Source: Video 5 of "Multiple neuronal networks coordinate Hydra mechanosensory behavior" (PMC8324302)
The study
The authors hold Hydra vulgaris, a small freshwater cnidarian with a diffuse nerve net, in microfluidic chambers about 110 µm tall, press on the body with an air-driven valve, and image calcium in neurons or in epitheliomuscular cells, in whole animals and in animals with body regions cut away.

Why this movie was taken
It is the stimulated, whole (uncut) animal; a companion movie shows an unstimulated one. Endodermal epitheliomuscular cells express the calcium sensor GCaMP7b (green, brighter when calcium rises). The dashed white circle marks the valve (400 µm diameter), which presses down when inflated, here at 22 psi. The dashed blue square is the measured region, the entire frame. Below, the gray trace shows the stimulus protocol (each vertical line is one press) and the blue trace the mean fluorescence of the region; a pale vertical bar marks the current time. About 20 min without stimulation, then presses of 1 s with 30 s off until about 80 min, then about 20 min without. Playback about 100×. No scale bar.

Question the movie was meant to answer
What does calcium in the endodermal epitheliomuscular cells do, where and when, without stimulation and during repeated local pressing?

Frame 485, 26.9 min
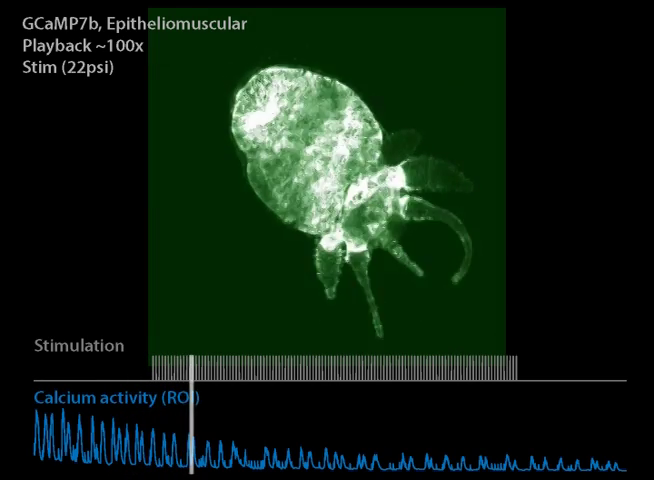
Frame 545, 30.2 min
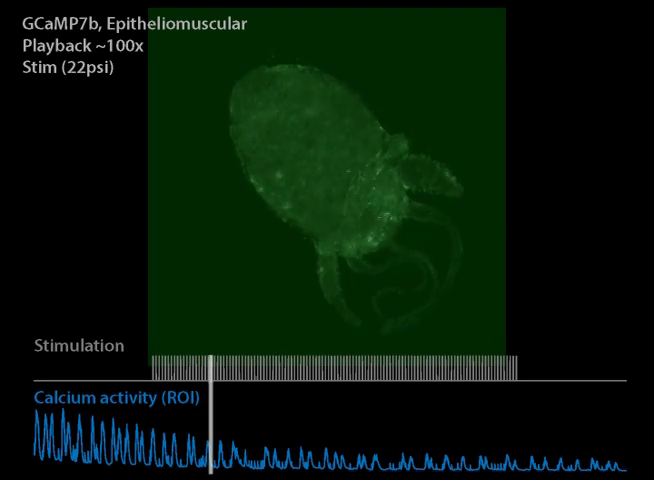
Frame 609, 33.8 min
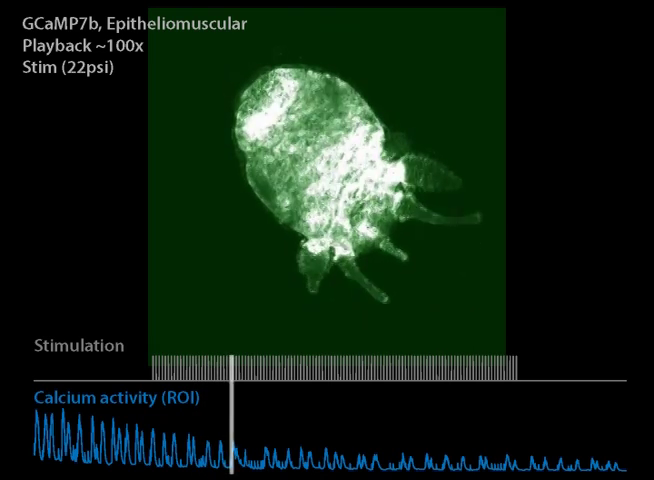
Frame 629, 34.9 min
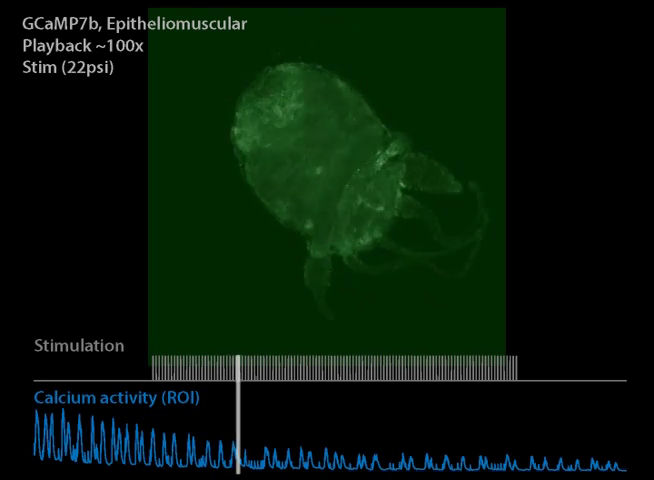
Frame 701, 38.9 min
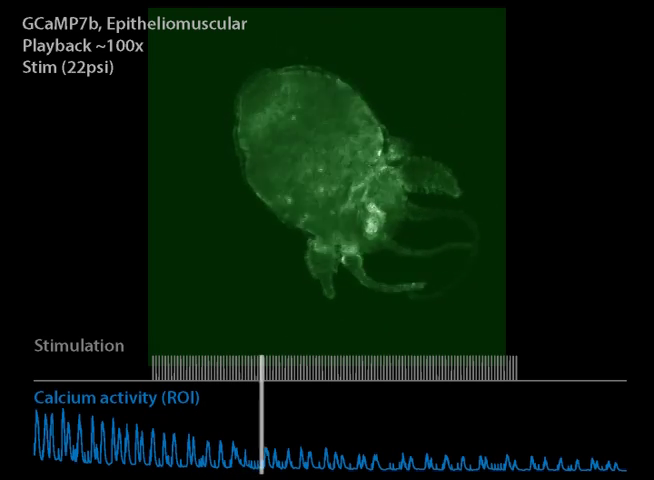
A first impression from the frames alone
Bursts may be two motor programs: foot-weighted with long tentacles, and oral or full with shortened tentacles. Seen: at 26.2, 40.7, 54.9, 75.3 and 94.3 min a strong foot signal accompanies long tentacles, and the aboral end looks narrow at 75.3 and 94.3 min. At 26.9, 33.8, 42.8, 67.1 and 80.0 min the oral column and tentacle bases fire strongly and several tentacles shorten. In close pairs (26.2/26.9, 54.9/55.8, 66.4/67.1 min) the foot-weighted event comes first. Established knowledge: Hydra has distinct nerve networks linked to longitudinal contraction, elongation and radial contraction. Inference: one trace peak type may hide two outputs, with endodermal circular contraction preceding recruitment of ectodermal longitudinal muscle.

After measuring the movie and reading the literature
Hydra's foot can fire without full tentacle pull-in
In one Hydra, 20 of 52 muscle-calcium events were weighted to the foot and 14 of those 20 left the tentacles mostly long, against 4 of the other 32, but the events grade smoothly into each other and do not separate into two programs.

Tests first that the idea needed and that failed or could not be run. Two programs should give two clusters: they are not seen. Foot-weighted events should come first: 9 of 13 close pairs, not significant. Circular contraction should narrow or lengthen the animal: neither is shown. Ectoderm, neurons and full-rate frames were not available.

Hydra contracts in pulses and bursts, and the source paper's figures that I viewed reduce muscle calcium to a whole-frame trace; one relevant supplement, Fig 2 supplement 3, stayed unopened. The first reader saw that similar peaks can differ in where calcium rises.

That spatial difference is real in this animal. At 26.2, 31.6, 45.1, 66.4, 84.2 and 94.4 min the foot is 1.5 to 3.1 times brighter than the oral column; at 33.8, 42.9 and 51.1 min the oral column is brighter. Of 20 foot-weighted events among 52, 14 kept at least 0.70 of tentacle length, against 4 of the other 32. The column also shortens less. The correlation (rho 0.53-0.58) weakens with other regions and vanishes when tiny events are counted or with one automatic axis.

A graded picture fits better than two programs. Tentacle shortening follows oral amplitude (rho -0.59), not foot amplitude (0.09), and the foot-weighted third of events is briefer with weaker oral signal. I infer that events differ mainly in how far the head end is recruited. Several results speak against a constant foot drive: foot pixels clip, some events are nearly oral-only, and in Video 4 foot and oral amplitude rise together (rho 0.59).

Pressing is not needed, since foot-weighted events make up 5/13, 12/30 and 3/9 before, during and after it. The unstimulated animal shows the trend among large events (rho 0.31-0.46) and not when small ones are included. In one footless animal the relation is reversed, consistent with a role for the foot but not proof.

The nearest paper opened, PMC8144215, found separate foot and body circuits, with foot-only firing and contraction at burst onset, and the source cites foot-to-hypostome propagation. What is left as new is narrow: whole endodermal events that stay foot-weighted while tentacles stay long, 12 of 52 with little column shortening. Szymanski and Yuste 2019, not available, may already show it.

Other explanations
1. Two discrete motor programs, the reader's reading (about 12%). For: extremes differ strongly in tentacles and column; foot-weighted events seldom follow one another (4 pairs vs 7.3 expected, p=0.047). Against: no bimodality in 52 events, though modest clusters could be missed; the cut is mine.

2. Endodermal circular contraction, then ectodermal longitudinal recruitment (about 5%). For: 3 of 3 named pairs. Against: no elongation, no consistent narrowing, 9 of 13 pairs overall is not significant. The needed test, imaging both layers, cannot be run here; the source says both layers are co-active in contractions.

3. One foot-to-head wave caught at different phases (about 15%). For: 13.3 s sampling and published propagation. Against: at 26.2 and 31.6 min foot weighting lasts two frames with no later oral peak. The full-rate frames needed to exclude it were not available.

4. Artefact of folding, focus, bleaching, clipping or region placement (about 10%). For: ratio drifts down over 100 min, the foot clips, one automatic version is null. Against: seen after detrending, in dim late events (84.2, 94.4 min), and between neighbouring events.

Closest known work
PMC8144215 (opened), the nearest: separate foot (ec5) and body (ec1A) neuron circuits; at burst onset the foot circuit alone fires and the foot contracts 2-4 times more than the body, then both synchronise. Same: foot-only drive separable from column drive. Differs: neurons and longitudinal contraction. Left as new: foot-weighted endodermal calcium events lasting about 20 s and their link to tentacle length, in one animal with conditional repeat in a second.

PMC8324302 (source, opened): pulses versus bursts, whole frame; cites Szymanski and Yuste 2019 for foot-to-hypostome propagation. That 2019 paper was not found in the open collection and may already show this.

PMC7452734 (passages opened): whole-body ectodermal and endodermal calcium under osmolarity change; layers can be co-active in sustained contractions; no foot/oral split in passages read.

PMC3882753 (search listing only): innexin-2 neurons of the lower column coordinate contraction.

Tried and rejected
Two-cluster mixture: not preferred. Foot narrowing: no link. Ordering over all close pairs: not significant. Foot leading oral within events: cross-correlation nearly symmetric, no before/after-peak difference. Stimulus dependence: similar fractions. Automatic axis on the main movie: coding error, then rho 0.01, which I suspect, without proof, reflects its distal oral region and outlying small events. Video 4 with small events: null. A threshold on event size was applied after that null, so the Video 4 repeat is partly post hoc, although the first automatic run, with a size threshold, had already given rho 0.34, p=0.009. Headless movie: nothing to measure.

